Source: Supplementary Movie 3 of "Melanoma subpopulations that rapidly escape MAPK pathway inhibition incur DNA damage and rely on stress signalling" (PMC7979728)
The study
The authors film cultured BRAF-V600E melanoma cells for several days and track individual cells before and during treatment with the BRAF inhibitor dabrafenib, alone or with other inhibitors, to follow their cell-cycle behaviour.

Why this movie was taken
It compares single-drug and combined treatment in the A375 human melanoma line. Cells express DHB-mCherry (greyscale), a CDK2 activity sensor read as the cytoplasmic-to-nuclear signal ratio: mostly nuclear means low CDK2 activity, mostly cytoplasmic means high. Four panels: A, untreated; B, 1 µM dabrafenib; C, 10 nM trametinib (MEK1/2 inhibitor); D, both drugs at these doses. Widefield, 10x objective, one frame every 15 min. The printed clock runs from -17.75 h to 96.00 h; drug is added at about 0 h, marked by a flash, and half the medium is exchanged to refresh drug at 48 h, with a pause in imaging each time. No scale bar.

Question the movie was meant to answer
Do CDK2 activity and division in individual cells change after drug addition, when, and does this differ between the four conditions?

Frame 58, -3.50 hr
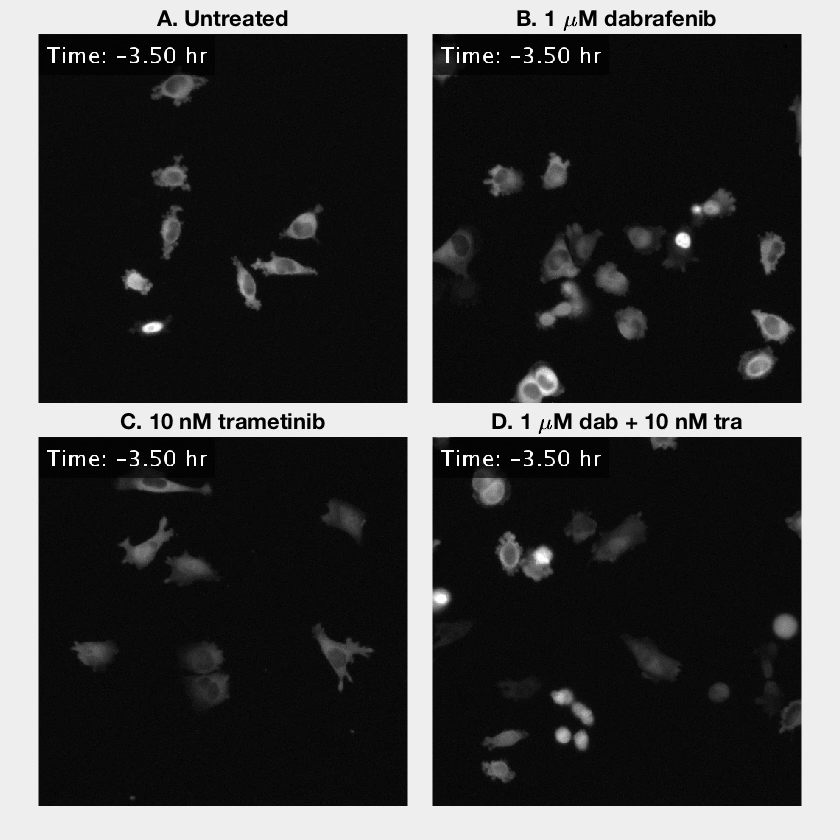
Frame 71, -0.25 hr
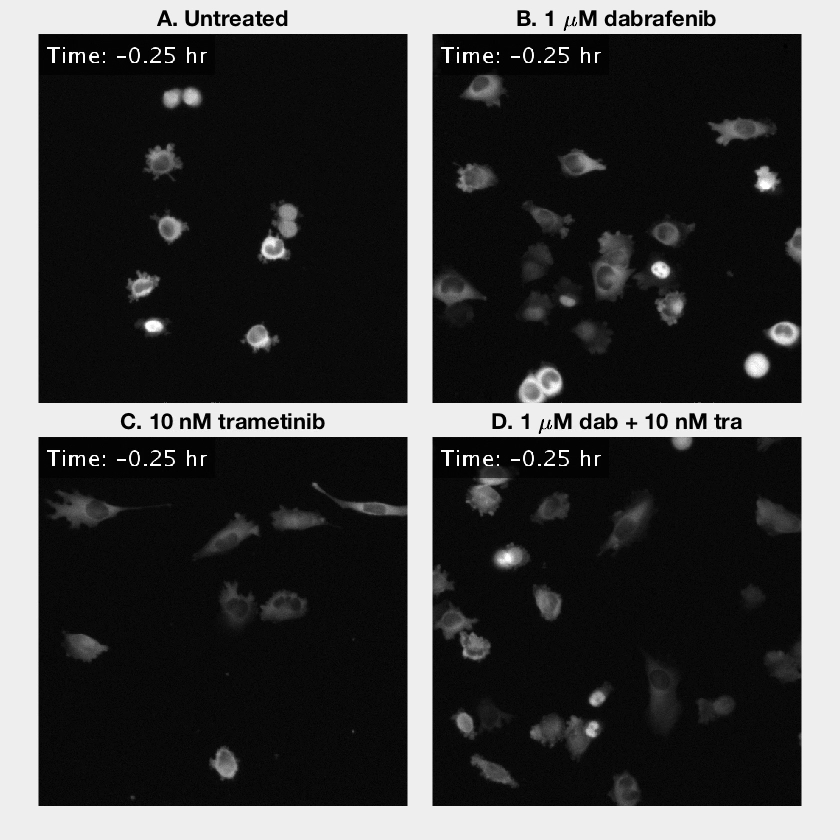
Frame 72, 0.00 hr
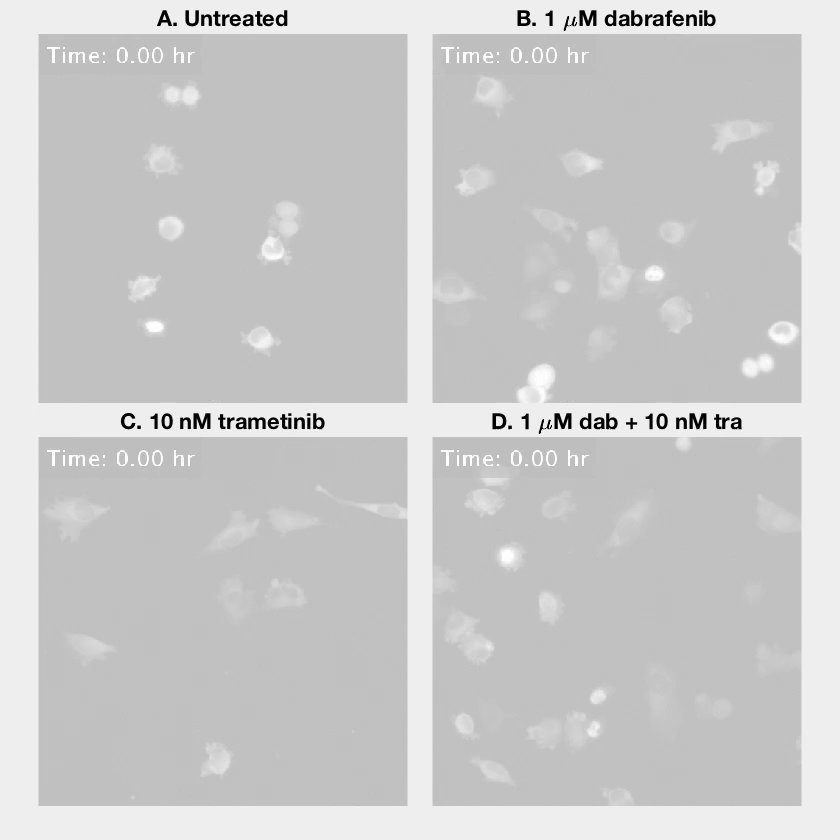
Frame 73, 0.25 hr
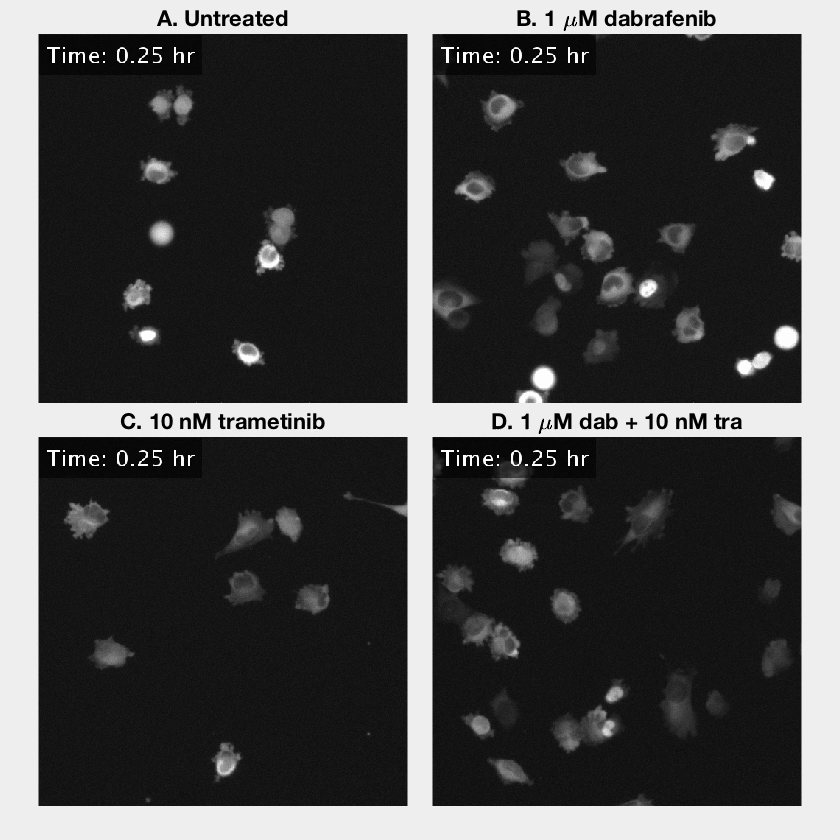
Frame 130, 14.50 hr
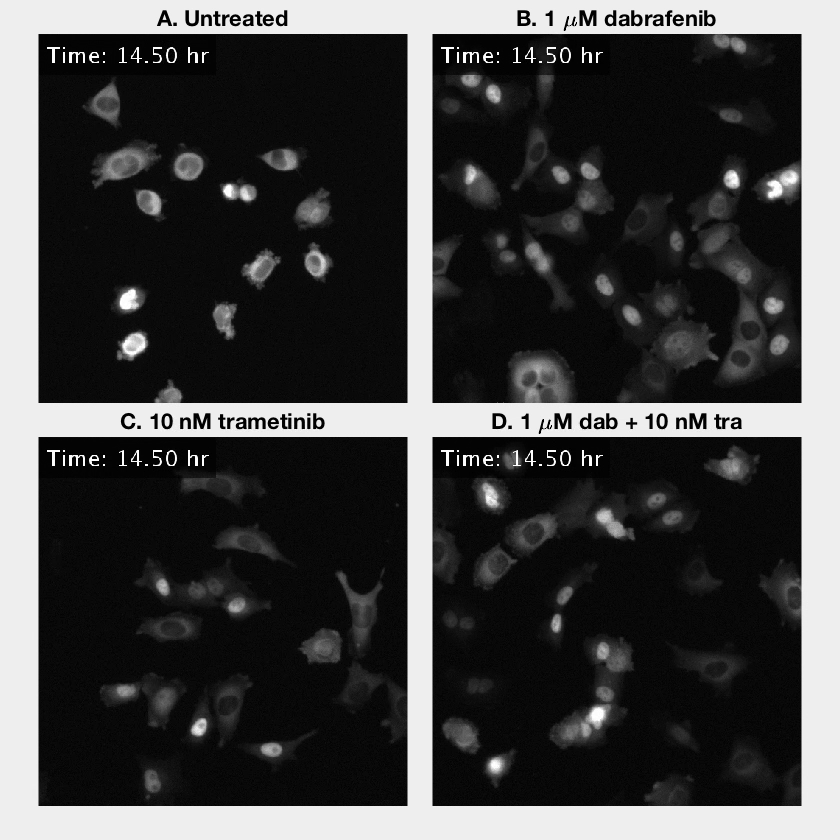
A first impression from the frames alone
Two apparent sisters in untreated cells both seem to fail mitosis, one after a transient two-lobed stage. Seen in sampled frames: a pair at -11.25 h gives two cells that hardly move. One has a dark nucleus at 5-8.25 h, is a bright lobed body at 11.5-18 h, and is a single spread cell with a dark nucleus near 34 h. The other stays at one site, has a dark nucleus at 8.25-14.5 h, is a sphere at 18 h, two-lobed at 21.25 h, a sphere again by 24.5 h and round until about 43 h, then re-spreads with several bright bodies. The notes date its long round state only from about 22 h. Inference: the furrow may have regressed before a prolonged round arrest, and both sisters may have inherited one defect, such as extra centrosomes, chromatin bridging or missegregation. This happens without drug, so abnormal mitoses elsewhere need not be drug-induced.

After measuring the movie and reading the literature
Two untreated sister melanoma cells divide abnormally
With no drug present, both daughters of one melanoma cell had an abnormal next division: one apparently skipped splitting, and the other split, looked like a single ball again for about 22 hours, then opened into at least three cells.

This is one lineage: 2 of 2 sisters divided abnormally, while 3 of 3 neighbouring cells followed in the same field split into two. No DNA, membrane or spindle marker is present, so the cause and mechanism are untested.

The two cells are sisters. In the untreated field a mother stays round from frame 9 to 22, at least 3.5 h, and splits at frame 23. Her daughters can be followed to the two bright cells described.

The upper sister reaches a high-CDK2 state with a dark, lobed nucleus. At 9.75-10.25 h the sensor becomes uniform through the cell, and within an hour it is concentrated in one lobed nucleus, with no furrow. The cell later raises its CDK2 reading again, spreads and leaves the field undivided. It skipped a division, by slippage, endomitosis or an endocycle.

The lower sister rounds and at 18.25-18.75 h makes two bodies. They stay attached and roll over each other until, at 22 h, only one disc remains. Neither leaves, because the signal is nearly kept, and the disc fits a sphere of both volumes. This supports regression or re-fusion but does not prove it: another daughter pair coalesced for hours and then parted as two ordinary cells.

The 'prolonged round arrest' needs correcting. From 24.5 to 31 h a bright nuclear compartment is visible, so the cell is round but interphase-like. From 32 to 43.75 h saturation hides the answer. At 44 h the sphere becomes a rod within one frame, and by 52-54.5 h it has opened into at least three cells. A tetraploid cell dividing in several directions fits best; unfused sisters, one of which divided, are a real rival.

The inherited-defect idea is plausible but unproven. A slow maternal mitosis is not enough to explain it: a second slow mother in the field had daughters that divided into two. No second concordant pair was found in coarse views of Movies 1 and 4, which were not tracked. The caution that an abnormal mitosis in these cells need not be drug-induced stands for this lineage.

The paper does not report it, and its untreated heatmap shows no lineages. Furrow regression under BRAF-V600E (PMC9287415) and multipolar division with daughter fusion after genome doubling (PMC13267767) are known. This is a new case of a known kind.

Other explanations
1) Unfused lower-sister daughters, stacked or one inside the other (entosis-like), separating at 44-53 h with one having divided meanwhile: for, the coalescing control pair and cells later separating; against, single-sphere outline for 22 h and abrupt elongation at frame 248. About 0.4. 2) Prolonged mitotic arrest 22-43 h, as first supposed: refuted for about 24.5-31 h by nuclear contrast; possible for about 32-43.75 h, hidden by saturation. 3) Upper sister returned from G2 without entering mitosis (endocycle): for, incomplete rounding; against, 0.5-0.75 h of homogeneous sensor and a switch within an hour. About 0.3; still a skipped division. 4) Unrelated cells or identity swap: rejected by tracking. 5) Coincidence or imaging stress: not excluded; this pair was selected for being odd, and two early maternal mitoses in this field were slow. 6) Display artefact: saturation hides detail but cannot create the split, merging or three cells.

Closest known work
Nearest opened: PMC9287415 (passages): BRAF-V600E causes furrow formation then regression and binucleate tetraploid cells in RPE-1. Same: driver, no drug, regression. Differs: mitotic duration not affected there; no sister concordance or A375 lineage in the passages read. PMC13267767 (opened, passages): 158 HCT116 lineages after cytochalasin-induced genome doubling; daughters of multipolar divisions often fuse with one another. Same: multipolar step and daughter fusion; differs: doubling is induced. PMC12176655 (opened, passages): multigeneration tracking, sister asymmetry and polyploidization after stress; unperturbed sisters show little heterogeneity; not spontaneous failure in both sisters in melanoma. Not opened, listing only: PMC6721694 (heat; slippage, cytokinesis failure, fusion, multipolar division), PMC9957731 (endomitosis and failed cytokinesis in giant cells), PMC6505630 (missegregated chromosomes missegregate at the next mitosis), PMC13325660 (spontaneous viable multipolar mitosis). What is left as new: only that both sisters of one untreated lineage did this, by different-looking routes.

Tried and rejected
Slow maternal mitosis as predictor: tested on the second slow mother and came out against. Departure of one lower daughter at 22 h: rejected by signal balance and frame-by-frame view. Repeated or spliced frames: none. Coalescence as proof of fusion: rejected by the control pair. Reading the 32-43.75 h sphere as mitotic from its flat intensity: not possible, saturated. Automated roundness detector: rough comparison only, since round interphase cells also trigger it. No rate of failed divisions was obtained for panel A or other movies.

